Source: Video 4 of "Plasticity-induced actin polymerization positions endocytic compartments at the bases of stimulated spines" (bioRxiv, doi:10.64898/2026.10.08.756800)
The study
The authors use live imaging and single-particle tracking in cultured rat hippocampal neurons (14-21 days in vitro) to examine where endosomes and lysosomes are and how they move in dendrites when single spines receive a plasticity-inducing stimulus (structural long-term potentiation, sLTP).

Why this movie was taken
It is the Rab11 example in a set covering four markers. White puncta are Rab11-mEmerald, marking recycling endosomes. The neuron also expresses tdTomato, a cytosolic fill used to identify shaft and spines; the white outline is presumably drawn from it. Left (Pre): before stimulation; right (Post): the same dendrite after it. They are separate recordings played side by side, each with its own clock. The blue circle marks the uncaging site, about 1 µm from the target spine head; a 405 nm laser released caged glutamate (MNI) there at 0.5 Hz for 2 min, between the recordings. Spinning disk or widefield (not specified for this video), 20 frames per second, about 17.4 s. Images are background-subtracted, bleach-corrected and thresholded. Scale bar 5 µm.

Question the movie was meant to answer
How do Rab11 endosomes move and where are they in the dendrite before and after stimulation of one spine, and do the two recordings differ?

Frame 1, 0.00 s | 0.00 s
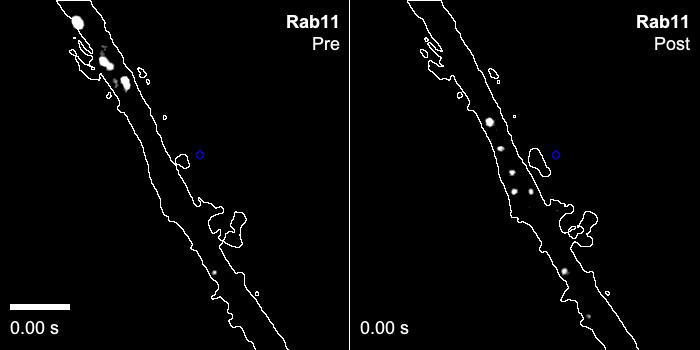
This stretch of dendrite carries recycling endosomes, the Rab11-bearing compartments that return internalised receptors and membrane to the surface. In other work on neurons, kinesin and dynein haul them along dendritic microtubules of mixed polarity, so they can run either way or pause, and myosin V can pull them into actin-rich spines. There they supply AMPA receptors and membrane as a potentiated spine grows. The experiment asks whether glutamate uncaging at one spine changes where these endosomes sit or how they move.

Before stimulation, the shaft beside the target spine holds no clearly detectable Rab11 endosome. The nearest bright ones lie about 8 µm away, in large bodies that could be single big endosomes or clusters too close to resolve, and one small punctum lies nearly 10 µm along the other way. After stimulation, the target spine's head outline encloses about 2.6 times the area, as expected of sLTP. Four small, separate puncta occupy the shaft 2.4-3.4 µm from the head's centre, and a larger one lies about 5 µm away. None is visible inside the head.

The endosomes may have been recruited or stopped here, but passing traffic could give the same snapshot, and thresholding hides dim carriers. The large bodies' absence likewise cannot be explained, because the interval between recordings was not shown. Only their motion can separate these readings.

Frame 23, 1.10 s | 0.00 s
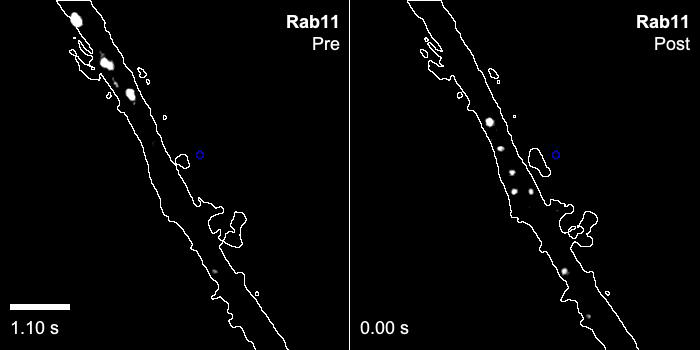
Before stimulation, the Rab11 body nearest the target spine sets off along the shaft toward it. It barely shifts for about 0.4 s, then covers roughly 0.9 µm in the next 0.7 s, keeping its compact form. A steady run at about 1.3 µm/s is too fast and straight for diffusion of something this size, so a microtubule motor is probably hauling it. Mixed microtubule polarity leaves open whether that is kinesin or dynein. This run precedes any glutamate release, so it is baseline traffic, and the body is still about 7 µm from the target.

Its neighbours only jitter, the middle one changing outline as if its parts were shifting or tugged. A very faint spot flickers at one place about 3 µm from the target spine, probably a dim, stalled carrier near threshold, so the shaft there may not be empty.

The post-stimulation recording is still held at 0.00 s, so its motionless puncta say nothing about mobility.

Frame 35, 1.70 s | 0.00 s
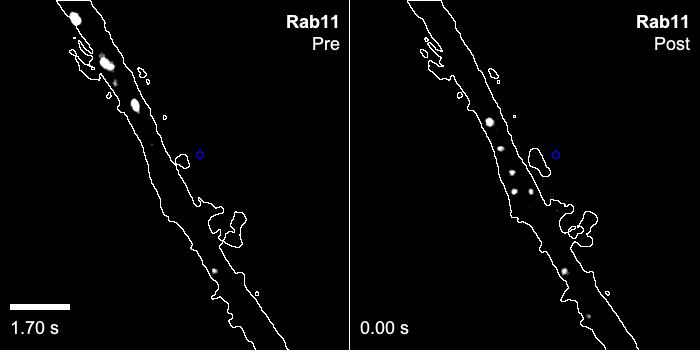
Before stimulation, the Rab11 body that set off continues its run toward the target spine, covering about another 1.0 µm in 0.6 s (roughly 1.7 µm/s) with no clear pause or reversal. It is now about 6 µm away. Such persistence strengthens the case for motor hauling. A dim tip often appears at its leading end and advances with it. Recycling endosomes are known to be tubular, so this may be a tubule drawn forward by motors, though a small carrier travelling just ahead would look similar.

The two large bodies behind stay in place, as does a dim, shape-shifting carrier in the gap, so the transport is selective rather than a drift of the whole dendrite. The faint spot nearer the target still flickers without moving.

The small punctum beyond the target also stays put, and one occupies the same site after stimulation. It may be a long-held endosome or a favoured stopping place. The post-stimulation recording has not yet started.

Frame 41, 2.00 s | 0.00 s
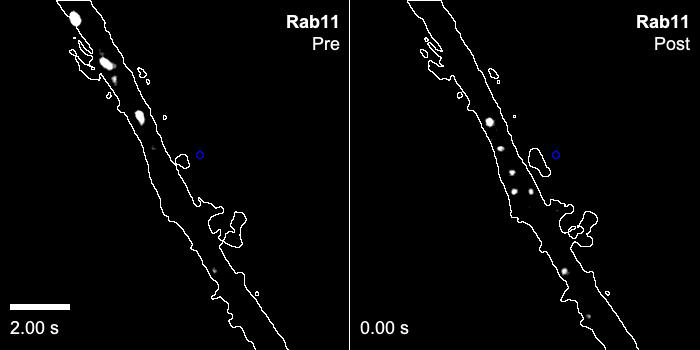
Before stimulation, the travelling recycling endosome speeds up, covering about 1.0 µm in 0.3 s (roughly 3.5 µm/s, about twice its earlier pace), with its largest step at the end. It is now about 5 µm from the target spine. Its neighbours stay put, so dendrite drift cannot explain this. The speed is high for a single motor walking at a constant rate. The endosome may have shed a tether or opposing motors, or released strain stored while it was held back, though its changing shape makes short-interval speeds imprecise.

Behind it, the middle body briefly joins the dim carrier in the gap through a faint strand. The strand then vanishes, leaving a brighter, more compact spot slightly nearer that body. A tubule stretching and recoiling or pinching off would look like this, but so would a small carrier shuttling near threshold.

The faint spot near the target fades and returns about 0.4 µm closer to it, so it may be a dim carrier beginning to move the same way rather than a fixed one, although two spots near threshold could look alike. The distant punctum stays in place. The post-stimulation recording still has not started.

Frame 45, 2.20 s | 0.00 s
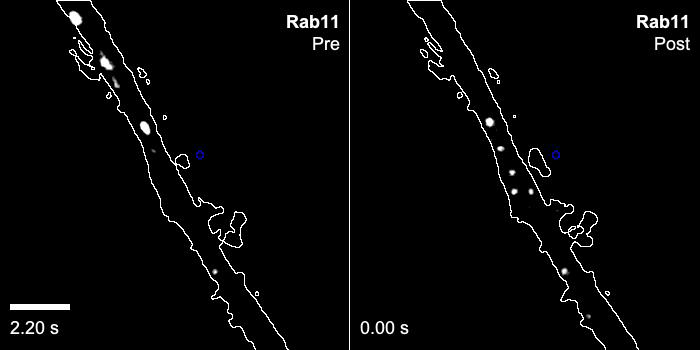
Before stimulation, the travelling recycling endosome is now in its fastest stretch yet, covering about 0.95 µm toward the target spine in 0.2 s (nearly 5 µm/s), in two similar steps. It is about 4 µm from the spine. Because the pace holds, and the body has become a smooth oval along its path, shape change cannot explain the speed. A single recoil should slow as strain is spent, so that idea weakens. Several cooperating motors meeting little drag, or a motor run on a microtubule that is itself moving, could add up to such a speed, but the movie shows neither directly.

Behind it, the dim carrier in the gap shifts about 0.4 µm the same way, away from the middle body, then halts and stretches into a thin streak. This suits a small tubular carrier moving back and forth.

The faint spot, about 2 µm ahead of the traveller, brightens roughly 0.2 µm farther on, now about 0.6 µm closer to the spine than where it first flickered. It may be a dim carrier creeping ahead of the large one, though its signal is close to threshold. The distant punctum stays in place. The post-stimulation recording has still not started.

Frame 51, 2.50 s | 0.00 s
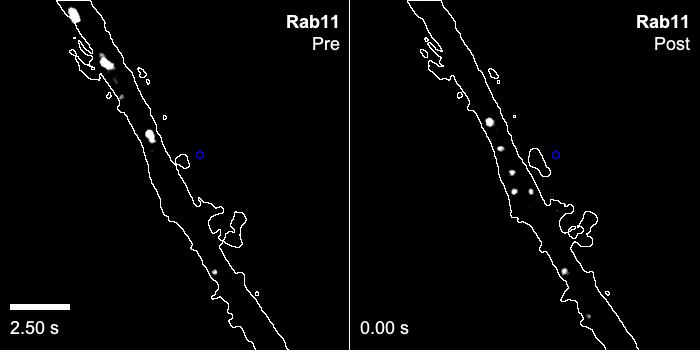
Before stimulation, the travelling recycling endosome brakes: its three successive 0.1 s steps toward the target spine shrink from about 0.4 to 0.3 to 0.1 µm, so it slows from roughly 4 to 1 µm/s. It is now a little over 3 µm from the spine. As it slows, its smooth oval becomes pinched, with a small lobe in front. Opposing motors, a tether or an obstacle may be holding the rear while the front is still pulled, though two abutting endosomes could look alike. Slowing also revives a decaying strain release as part of the fast phase.

Behind it, the dim carrier appears to divide. Its streak stretches the same way and breaks into a leading spot, which ends about 0.9 µm beyond the streak's former tip, and a remnant that stays and fades. This suits a motor-drawn tubule undergoing fission, but a sub-threshold strand could still join them.

The spot ahead of the traveller only flickers in place. The post-stimulation recording is still held.

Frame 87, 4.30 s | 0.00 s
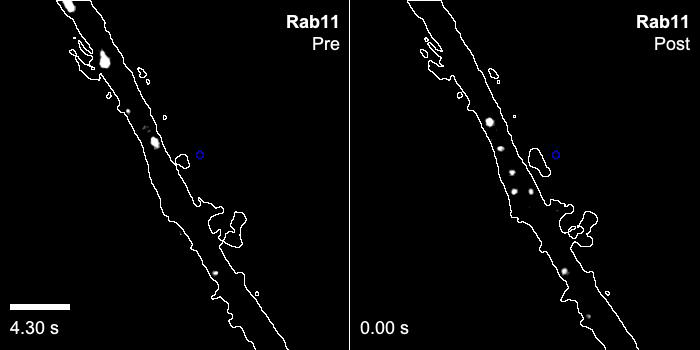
Before stimulation, the travelling recycling endosome brakes to a halt. It covers about 0.6 µm by 3.1 s, then only jitters for 1.2 s, roughly 2.8 µm from the target spine head. It stops just short of where the faint spot flickered; that spot is no longer distinguishable, so docking or an obstacle there is possible. Endosomes can thus park near this spine without stimulation, so the post-stimulation puncta need not have been recruited.

At about 4.0 s the parked endosome appears to release a small carrier from its rear, which moves backward roughly 0.4 µm by 4.3 s and dims. Fission under opposing motor pull fits, though a separate carrier could have emerged from its glare.

The farthest body meanwhile heads away from the spine, partly leaving view, while the middle body stays: traffic is bidirectional. The split-off leading spot advances about 1 µm, then mostly stalls. Its remnant persists, briefly touches the middle body through a strand, then disappears, perhaps reabsorbed. The post-stimulation recording remains held.

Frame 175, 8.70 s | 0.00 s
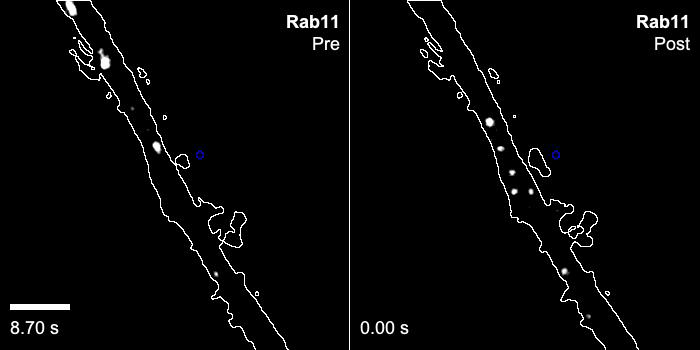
Recycling endosomes here shuttle rather than flow one way, still without stimulation. The farthest large body returns into view and moves roughly 1.7 µm toward the target spine by 6.5 s, then reverses and retreats about as far by 8.7 s. Alternating control by kinesin and dynein, or switching between opposed microtubules, would produce this.

The split-off leading spot also appears to turn back. It moves toward the middle body at a fairly steady 0.9 µm/s, then disappears by 8.0 s as that body bulges on the facing side. Fusion or close docking fits, though fading below threshold is possible. The carrier shed by the parked endosome probably ran back about 1.7 µm by 5.0 s and then stalled beside the leading spot's former site, although the two dim carriers could have swapped identities.

The middle body meanwhile draws out a tubule-like process on its far side. At 4.9 s the tip detaches, then runs about 0.7 µm farther from the spine in 0.3 s and fades, as expected of a carrier pulled off by a motor. A similar process reappears near 8.7 s. The parked endosome creeps only about 0.4 µm closer, to roughly 2.4 µm from the spine head, suggesting tethering or balanced motors. The post-stimulation recording remains held.

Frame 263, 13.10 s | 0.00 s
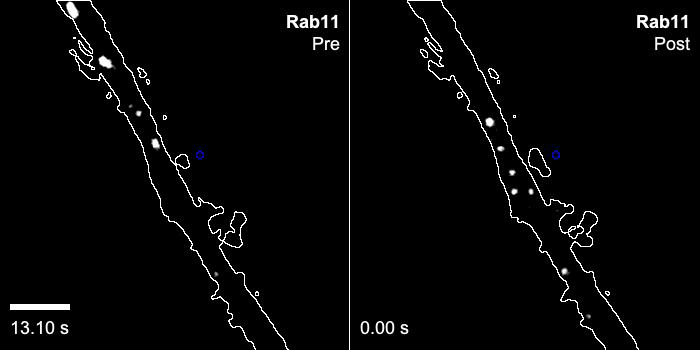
Still before stimulation, the shaft supports two transport states on the same stretch: large recycling endosomes stay parked while small carriers run past them. One small carrier emerges at 9.5 s from the side of the middle body facing the target, where the backtracking spot had vanished earlier. It may have budded there, or let go after docking. It crosses the dim stalled carrier and covers about 6.6 µm in 2 s (just over 3 µm/s), skirts the parked endosome from about 11.4 s, then continues more slowly, near 2 µm/s. It comes within about 2 µm of the spine head's centre and is drawing beyond the head at 13.0 s, still in the shaft, before dimming below threshold.

A second enters at the edge of view by 8.8 s, about 1 µm to the side of the farthest body, so it need not have come from it. It passes the middle body at 11.3 s without lasting merger and crosses the stalled carrier at 12.4 s, covering about 10 µm by 13.1 s (mean 2.4 µm/s).

Such long runs suit motor transport, probably along tracks separate from the parked endosomes. The farthest body leaves view and returns; the parked endosome only jitters. Unstimulated traffic therefore passes right by this spine. The post-stimulation recording remains held.

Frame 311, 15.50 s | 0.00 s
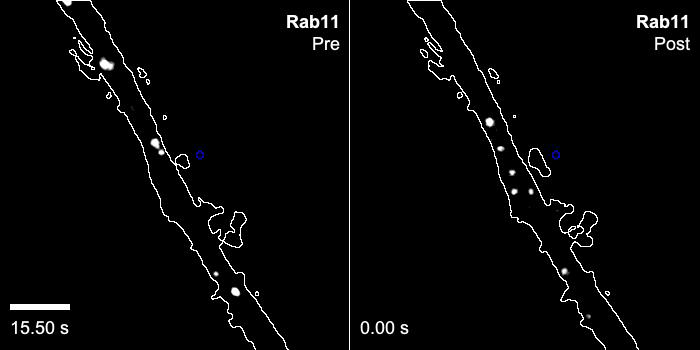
Before stimulation, large recycling endosomes also reach this stretch from the opposite direction. A compact body enters from the far end beyond the target spine by 13.5 s and runs about 5 µm toward it in 2 s, near 4 µm/s in its faster stretch and roughly 2 µm/s afterwards. It is still about 12 µm from the spine head. Meanwhile the farthest large body, on the other side, recedes until almost out of view. Opposed traffic suits mixed microtubule polarity, although either motor could drive each run.

The small carrier that had passed the target spine probably keeps going: a dim spot reappears at intervals farther along the shaft, about 5 µm beyond the head by 15.0 s, consistent with one carrier moving at about 2.4 µm/s. Dim carriers can thus drop out of sight without stopping.

The second small carrier advances quickly, almost stalls behind the parked endosome from 13.6 s, overlaps it from 14.8 s, and by 15.5 s a similar spot sits just in front, about 2 µm from the spine head. It probably slipped past after a brief hold-up, but brief fusion followed by budding is possible.

The parked and middle bodies hold position and the distant punctum only flickers. Small puncta thus arrive here without glutamate. The post-stimulation recording remains held.

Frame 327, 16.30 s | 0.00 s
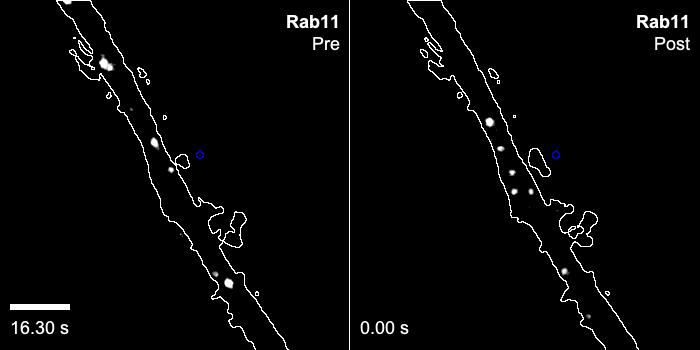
Before stimulation, a small recycling endosome is carried to the base of the target spine without visibly entering it. The carrier that had emerged in front of the parked endosome covers about 1.6 µm in 0.8 s, at roughly 2.5 µm/s until 16.1 s and then at about half that. It comes within about 1.2 µm of the head's centre, still in the shaft. Its advance fits microtubule transport; the late slowing could be the start of a pause, from a tether, an obstacle or pull by myosin on actin at the spine base, and the movie does not separate these. The parked endosome stays behind, changing outline only slightly, so slipping past and budding both remain possible.

Beyond the target, the large incoming body pauses until about 16.0 s, then resumes toward the spine at just over 2 µm/s, suggesting its motors were briefly restrained rather than lost. It is about 11 µm away. The middle body stays in place and fainter spots only flicker. The post-stimulation recording remains held.

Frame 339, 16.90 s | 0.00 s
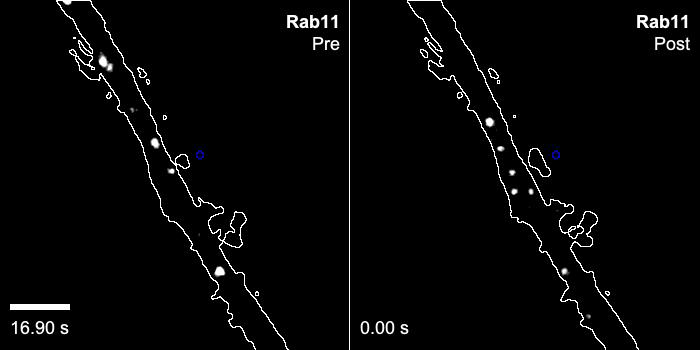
Before stimulation, the small recycling endosome that ran to the base of the target spine pauses there. For 0.6 s it only jitters, about 1.2 µm from the head's centre and still in the shaft. The motors may have been outcompeted by a tether or by myosin V on actin at the spine base, but an ordinary pause would look the same over so short a time. Either way, a Rab11 carrier can halt at this spine without glutamate.

The large incoming body advances about 1.2 µm toward the spine and is now just under 10 µm away. From 16.6-16.7 s it meets the distant stationary punctum, which by 16.9 s can no longer be resolved. Fusion, docking or simple overlap all fit.

The middle body separates into two touching lobes, suggesting a pair of endosomes or a budding one. The parked endosome stays put, and the post-stimulation recording remains held.

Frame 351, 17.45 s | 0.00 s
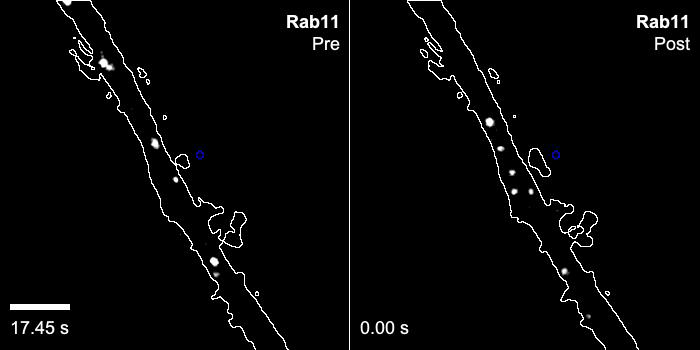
Before stimulation, the small recycling endosome leaves the base of the target spine and continues along the shaft after a pause of just under 1 s. It creeps about 0.2 µm until 17.2 s, then covers about 0.6 µm in 0.25 s (over 2 µm/s), and is now about 1.6 µm from the head's centre, on the far side. Regaining its earlier pace and direction suggests its motors stayed engaged against a brief tether or obstacle, although release and re-engagement would look alike. It shows no capture into the unstimulated spine.

The large incoming body advances about 1 µm, to just under 9 µm from the spine. From 17.1 s a dim punctum separates behind it and stays fixed near the distant punctum's earlier site. This favours overlap or brief contact over lasting fusion, though a shed fragment is possible.

The parked and two-lobed middle bodies hold position. The post-stimulation recording remains held, so mobility after glutamate is still unknown.

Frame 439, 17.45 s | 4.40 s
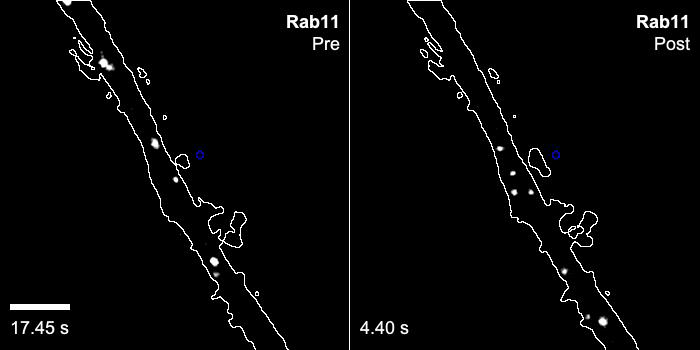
After stimulation, the recycling endosomes near the target spine split into two behaviours: four small puncta stay put while a larger one, farther off, is hauled away. The four lie in the shaft about 2.5-3.5 µm from the head's centre and keep their positions for 4.4 s, suggesting tethering or balanced motors. Parking also occurred before glutamate, so this alone does not show that stimulation captured them.

The larger endosome runs directly away from the spine, covering about 7.4 µm in 1.5 s. That is about 5 µm/s, matching the fastest earlier run, so rapid transport survives stimulation at this distance. It continues for about 3 µm, then halts abruptly at 2.2 s near the limit of view and dims; it jitters there for about 1 s before disappearing by 3.5 s, so even a fast run here can end in a pause.

By 3.2 s another large body has entered from the opposite end and moves toward the target at about 2 µm/s, still some 14 µm away. Traffic therefore remains bidirectional, with no visible entry into the enlarged spine. The pre-stimulation recording has ended.

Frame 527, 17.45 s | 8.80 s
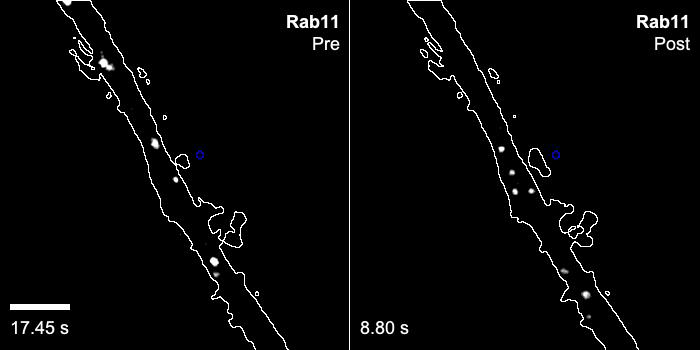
After stimulation, the large incoming recycling endosome runs toward the target, meets a parked punctum, then turns back. It covers about 4.8 µm in 2.2 s at a fairly steady 2 µm/s, passing a dim stationary carrier. At 6.6 s it reaches the punctum about 9 µm from the spine head, and the two stay overlapped through 8.1 s. By 8.8 s the large body has run back about 2.4 µm, averaging at least 3 µm/s, while a dimmer spot remains at the punctum's site.

Separation argues against lasting fusion. Brief docking, with or without membrane exchange, or simple overlap fits; the dimming alone proves no transfer. The reversal suggests opposing motors took over or the endosome switched tracks. The incoming body before stimulation met a punctum at this same site, so it is probably a favoured stopping place independent of glutamate.

The four puncta near the enlarged spine remain parked to 8.8 s, shifting no more than about 0.2 µm, and none enters the head.

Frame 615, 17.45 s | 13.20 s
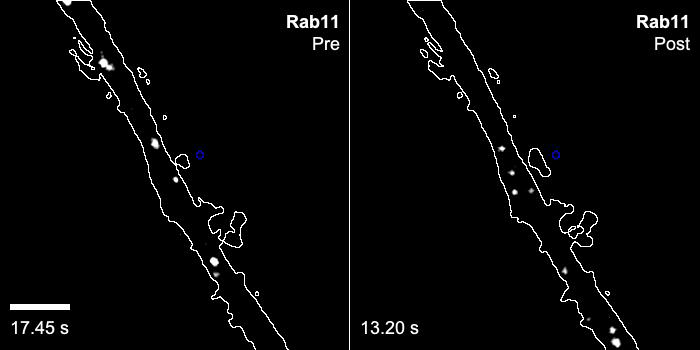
After stimulation, the large recycling endosome that turned back at the parked punctum keeps retreating from the target spine, averaging about 3 µm/s until 9.5 s, then roughly 1.6 µm/s until 11.0 s, and slowing further as it nears the edge of view. By 12.5 s it is almost gone. By 13.2 s two bodies about 1 µm apart have come in from that end, the smaller one nearer the target. They may be the same endosome returning with a companion or a shed fragment, or new arrivals.

The punctum it touched remains at its site, dim at 9.5 s but bright and compact again by 10.3 s. Its earlier dimming was therefore reversible and probably reflects focus or threshold, which weakens lasting fusion or loss of membrane.

The four puncta near the enlarged spine still hold position, only fluctuating in brightness. Such persistence favours tethering over evenly matched motors, but the endosome parked before glutamate stayed comparably long. None visibly enters the head.

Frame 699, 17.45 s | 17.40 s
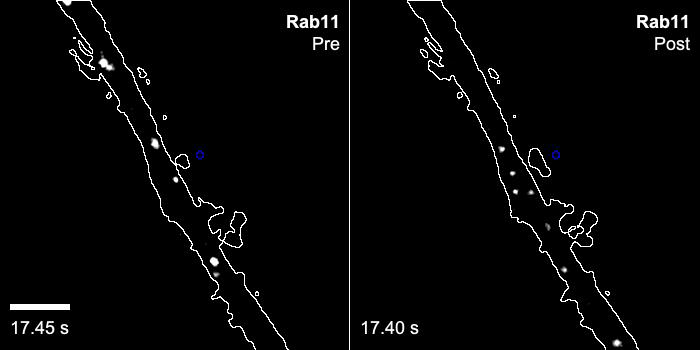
After stimulation, the two recycling endosomes that came in together now part, so their motion is controlled separately. The smaller runs about 10 µm toward the target spine in 4.2 s, mostly at 2.5-3 µm/s. It passes the parked punctum between 15.3 and 16.0 s, dims and slows, ending in the shaft about 5.4 µm from the head; its regular progress favours one carrier throughout. The larger follows for about 4 µm, turns back after 16.0 s and retreats equally far at just over 3 µm/s. It turns about 3 µm short of that punctum, so reversal does not require contact there; a switch between opposing motors or microtubule tracks fits.

The four puncta near the enlarged spine stay parked to the end, with no visible entry into its head. Transport is therefore uneven along this dendrite: runs and reversals continue farther away, but none is seen within about 5 µm of the head in the whole post-stimulation recording, whereas before glutamate three endosomes ran into that zone and two small ones passed the spine. This fits a local loss of motor transport at the stimulated spine. With so few carriers, a lull in traffic could look similar, and the puncta's arrival was not recorded.

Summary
Recycling endosomes return internalised receptors and membrane to the dendrite surface. In other work, kinesin and dynein move them along dendritic microtubules, and myosin V draws some into spines. Here Rab11 endosomes alternate between parking and fast runs in both directions, but after stimulation the runs are seen only away from the target spine.

Before stimulation, a large endosome sets off within the first second, reaches nearly 5 µm/s by 2.2 s and parks 2.4-2.9 µm from the target spine head's centre from about 3.1 s. Another large body, farther off, reverses repeatedly. One small carrier leaves a parked body at 9.5 s and passes the spine by about 13 s. A second, which entered at 8.8 s, slips by the parked endosome around 15 s, pauses at the spine base around 16.3-17.2 s and moves on, while a large body approaches from the opposite side.

After stimulation, the spine head outline is about 2.6 times larger in area. Four small puncta stay parked 2.4-3.4 µm from its centre for all 17.4 s. A larger endosome, starting about 5 µm away, departs at about 5 µm/s. Others enter from the opposite side, and two turn back (about 8.3 s and after 16.0 s). No endosome visibly enters the head in either recording.

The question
Partly answered: the recordings differ near the target spine, not along the whole dendrite. Top speeds are near 5 µm/s in both, and pauses and reversals occur in both. Before (0-17.45 s), three endosomes ran to within 5 µm of the head and two small ones passed it. After (0-17.4 s), none ran there; the closest moving carriers stayed just over 5 µm away and only parked puncta lay nearer. The first "before" frame has no clear endosome beside the spine, whereas four puncta sit there throughout "after". This fits local loss of transport and retention at the stimulated spine.

Another Rab11 pair from the same set looks similar: runs crossed the target region before, and only parked puncta lay within about 4 µm afterwards. In a mock pair without caged glutamate, which used Rab4, a carrier still ran past the target. However, one endosome also parked here without glutamate, carriers are few, the puncta's arrival was not recorded, and thresholding may hide dim carriers, including any in the head.

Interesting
Endosomes seem to stop at fixed sites. A punctum sits 9-10 µm from the spine at the same site in both recordings, and one of the four later puncta lies within about 0.7 µm of both the earlier faint spot and the parked endosome. In other work, actin patches at spine bases stall dendritic lysosomes, as barriers and through myosin V tethers (PMC6669925); such patches, or ER contacts, could act here too. Moderately sure of the shared sites, unsure of the cause. Test by labelling actin or ER, then depolymerising actin.

Runs near 5 µm/s exceed typical single-motor speeds. Motor teams, released strain or moving microtubules could contribute. Fairly sure of the speed, unsure of the mechanism. Test with faster tracking, labelled microtubules and acute motor inhibition.

The large bodies on one side of the spine before stimulation are absent afterwards, where small puncta are parked. They may have divided, or simply left while other carriers arrived. Low confidence. Test by imaging continuously through uncaging, with photoconverted Rab11 endosomes and mock-uncaged controls.

